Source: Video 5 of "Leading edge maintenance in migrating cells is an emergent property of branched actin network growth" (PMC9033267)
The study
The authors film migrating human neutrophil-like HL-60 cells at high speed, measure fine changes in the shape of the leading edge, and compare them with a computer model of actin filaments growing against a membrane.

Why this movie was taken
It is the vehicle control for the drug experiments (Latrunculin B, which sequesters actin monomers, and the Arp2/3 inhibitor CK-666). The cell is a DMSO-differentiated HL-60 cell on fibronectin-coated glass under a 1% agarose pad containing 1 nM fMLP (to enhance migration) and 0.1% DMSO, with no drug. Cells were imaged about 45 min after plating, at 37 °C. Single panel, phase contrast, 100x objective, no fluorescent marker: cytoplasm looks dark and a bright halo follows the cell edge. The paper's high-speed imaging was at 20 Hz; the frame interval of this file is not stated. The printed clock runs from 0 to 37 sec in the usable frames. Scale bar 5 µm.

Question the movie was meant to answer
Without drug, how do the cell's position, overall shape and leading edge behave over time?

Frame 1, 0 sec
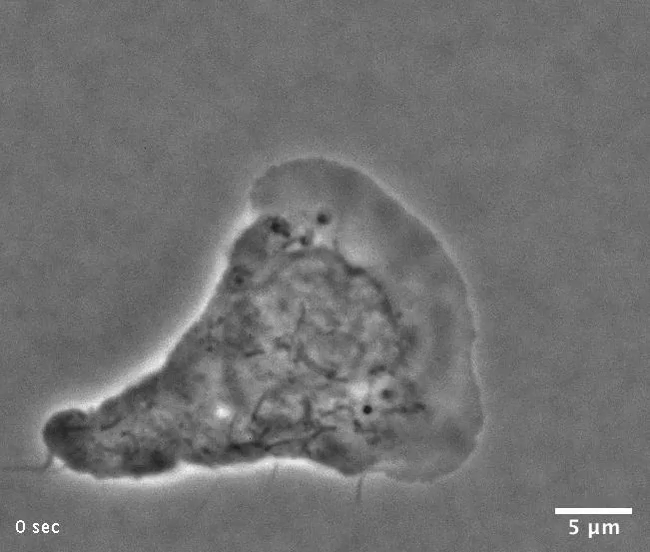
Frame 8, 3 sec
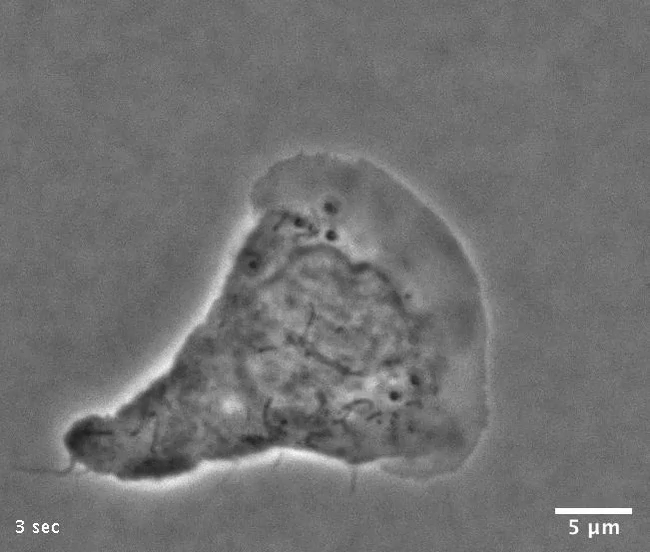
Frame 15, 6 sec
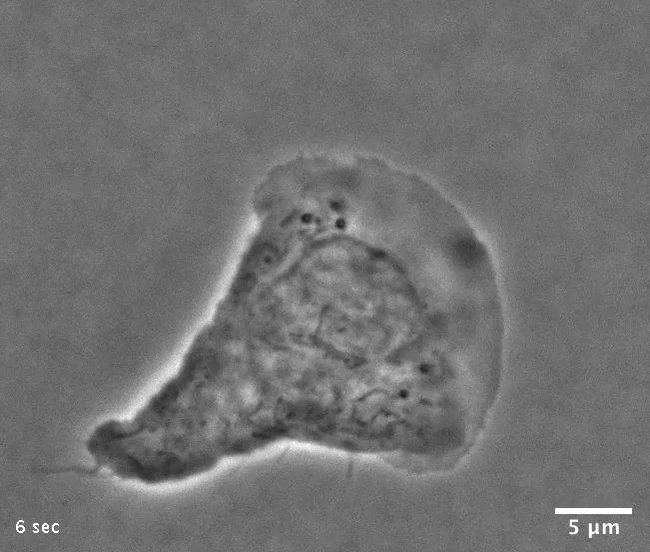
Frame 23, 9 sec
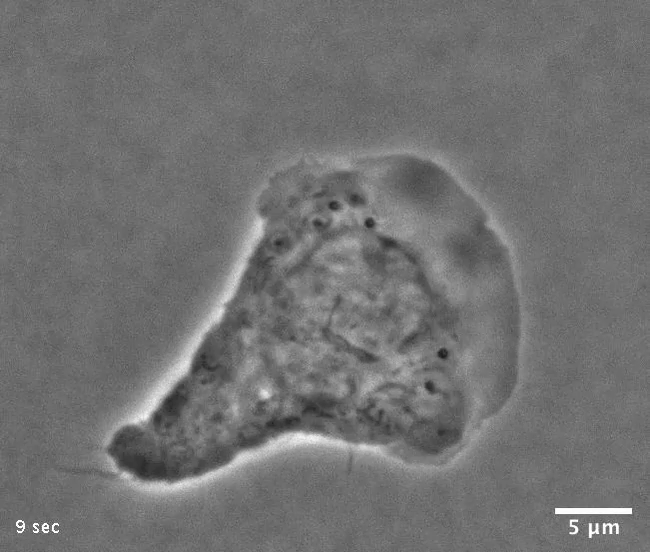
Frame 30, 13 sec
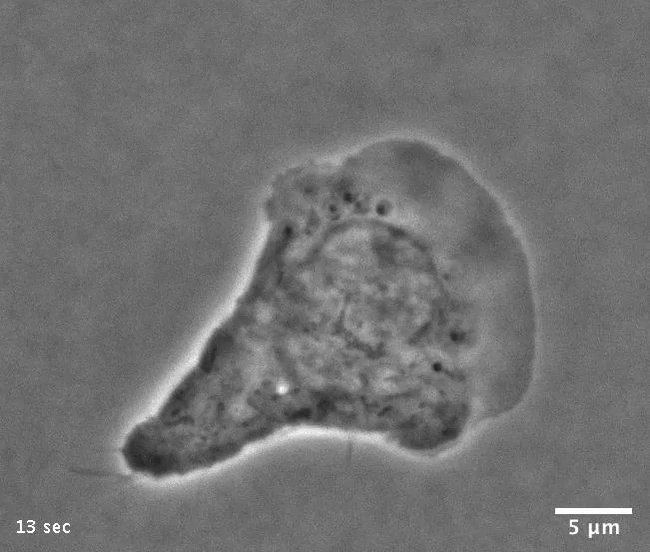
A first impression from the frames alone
The stalled lamellipodial margin is finely serrated while the advancing margin beside it stays smooth. The frames show teeth along the upper margin from about 3 to 9 sec, where protrusion has stopped or reversed, next to a smooth contour where the sheet still advances. The ragged lower corner repeats the pairing later (17-30 sec) and becomes smooth when it rounds off by 34 sec. The background says fine leading-edge shape is what the study models. The inference is that smoothness is actively maintained by actin growth and branching and lost within seconds where growth fades. Alternatively, point adhesions hold the teeth while the membrane between them draws back. One undrugged cell thus offers an internal comparison of stalled and growing edge.

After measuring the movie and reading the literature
Slowing edge of a crawling cell turns toothed
In one undrugged neutrophil-like cell, and in one drugged cell checked the same way, the advancing front is smooth while edge that slows, stops or withdraws is rougher; why it roughens, whether from weaker actin growth or from snagging on the glass, cannot be told from these films.

First, what could not be tested. The film carries no label for actin, Arp2/3 or adhesion, shows one control cell, and holds one image per 1.1 s, so neither the proposed mechanism nor the relaxation time can be checked.

What is seen is real. The cell pushes a thin sheet to the right while its upper flank slows, stops and is drawn in. The flank's fine roughness is 57-90 nm, against mostly 21-29 nm on the neighbouring front. Straight artificial edges with the same contrast and real noise read 16-29 nm. Over the whole cell, 35 of 37 retracting, 50 of 62 stopped and 59 of 84 slow edge samples are rougher than nearly all fast-advancing edge, where 23 of 460 are. The samples overlap, so this is one cell. Edge contrast explains part of the relation, not all (rank correlation -0.66, -0.41 after removing contrast).

There are exceptions. The lower corner is smooth while slow at frames 23-35 and stopped at 63-65, and ragged while creeping outward. One stopped upper sector is smooth, one slowed sector barely roughens, and one roughens without slowing. The teeth precede the stop, which partly meets the reader's own refutation.

The latrunculin cell repeats the pattern: 26-27 nm advancing, 43 nm stopped, 46-51 nm withdrawing, though contrast differs. The keratocyte repeats it mainly for withdrawal: 90 of 107 withdrawing samples are rough but only 20 of 60 stopped ones.

Two causes remain, both inferred. Weakened growth may let the edge stop unevenly: roughening begins during slowing, and one of two sectors that slowed without retracting roughened clearly and then smoothed. Or the edge may snag on the glass while it withdraws: one tooth held as the bay beside it retreated 1 µm, but only one tip of four did so, and persistence in place is not special to the flank. I give the first 45% and the second 35%; they may act together.

The source paper pools cropped, advancing fronts and never compares local speed with local roughness in what I read and opened. Its low-monomer result is the nearest known one, but the measured excess lies at longer wavelengths. Stalled keratocyte sides and lamellipodia cycling around fixed adhesions are known. What is left as new is a modest comparison within a cell. The authors' 20 Hz contours, extended to the flanks, would decide whether roughness follows slowing or only withdrawal; paxillin and Arp2/3 labels would address cause.

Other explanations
1) Substrate points hold while the edge between them withdraws, about 35%; may act together with the first. For: retracting edge is rough in 35 of 37 samples here and 90 of 107 in the keratocyte; the tooth at x 362 held at 155-157.5 px (frames 10-25) while the bay at x 334 retreated about 15 px (1 µm, frames 5-23); spikes remain on the withdrawing Lat B margin. Against: only 1 of 4 tips held; x 302 lagged slightly (7 px against 9-15 px for bays), x 278 and x 325 retreated 10 and 13 px, as far as the bays; lab-frame persistence is not special to the flank (0.58 at 1.1 s, against 0.76 at x 370-430 and 0.38 on the front); roughening precedes withdrawal. 2) Corner geometry, folding or ruffle overlap, about 13%: the notch at x 350-360 gives the highest values; against, teeth at x 278-325 lie off it. 3) Contrast or tracking artefact as the whole cause, about 7%: contrast covaries, but the noise control and contrast-matched subset argue against it.

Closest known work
Nearest: PMC9033267 (source, opened in passages and figures): fine leading-edge fluctuations relax through branched growth; less monomer raises amplitude and slows relaxation. Left as new: only the comparison of local speed with local roughness inside a cell. PMC3086868 (opened in passages): keratocyte actin density falls to the sides until tension stalls polymerization; same stalled flank, no serration in the passages read. PMC4167701 (opened in passages): fibroblast lamellipodia cycle around fixed filopodial adhesions; same moving edge around fixed points, but labelled, slower, no roughness. PMC7239657 (opened in passages): Ena/VASP loss alters lamellipodia; no stalled-edge comparison in those passages. PMC5923236 and PMC7407199: search openings only. Lacayo 2007, cited by the source, was not reached: the one id I guessed was not in the open collection, so prior report of roughness against speed is not excluded. Teeth and retraction fibres at withdrawing edges are established knowledge.

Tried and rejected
First polar trace ran into the background. Main traces at the upper left went wrong after about frame 38; points left of x 395-440 from about frame 38 on were excluded. Keratocyte and Lat B tables in a check and the Lat B table in a check followed wrong edges and are not used; a check retraced Lat B. My first reading, that substrate holding was best supported (60%), was lowered after counting tips (1 of 4 held) and edge that roughens while advancing. The noise control used straight edges and was run only on the main movie. Speeds are centred over two intervals, so order within about 1 s is not claimed. The last three frames give per-frame correlations of 0.02, 0.08 and 0.35. The upper 13 of 215 and front samples that are rough while fast are exceptions.

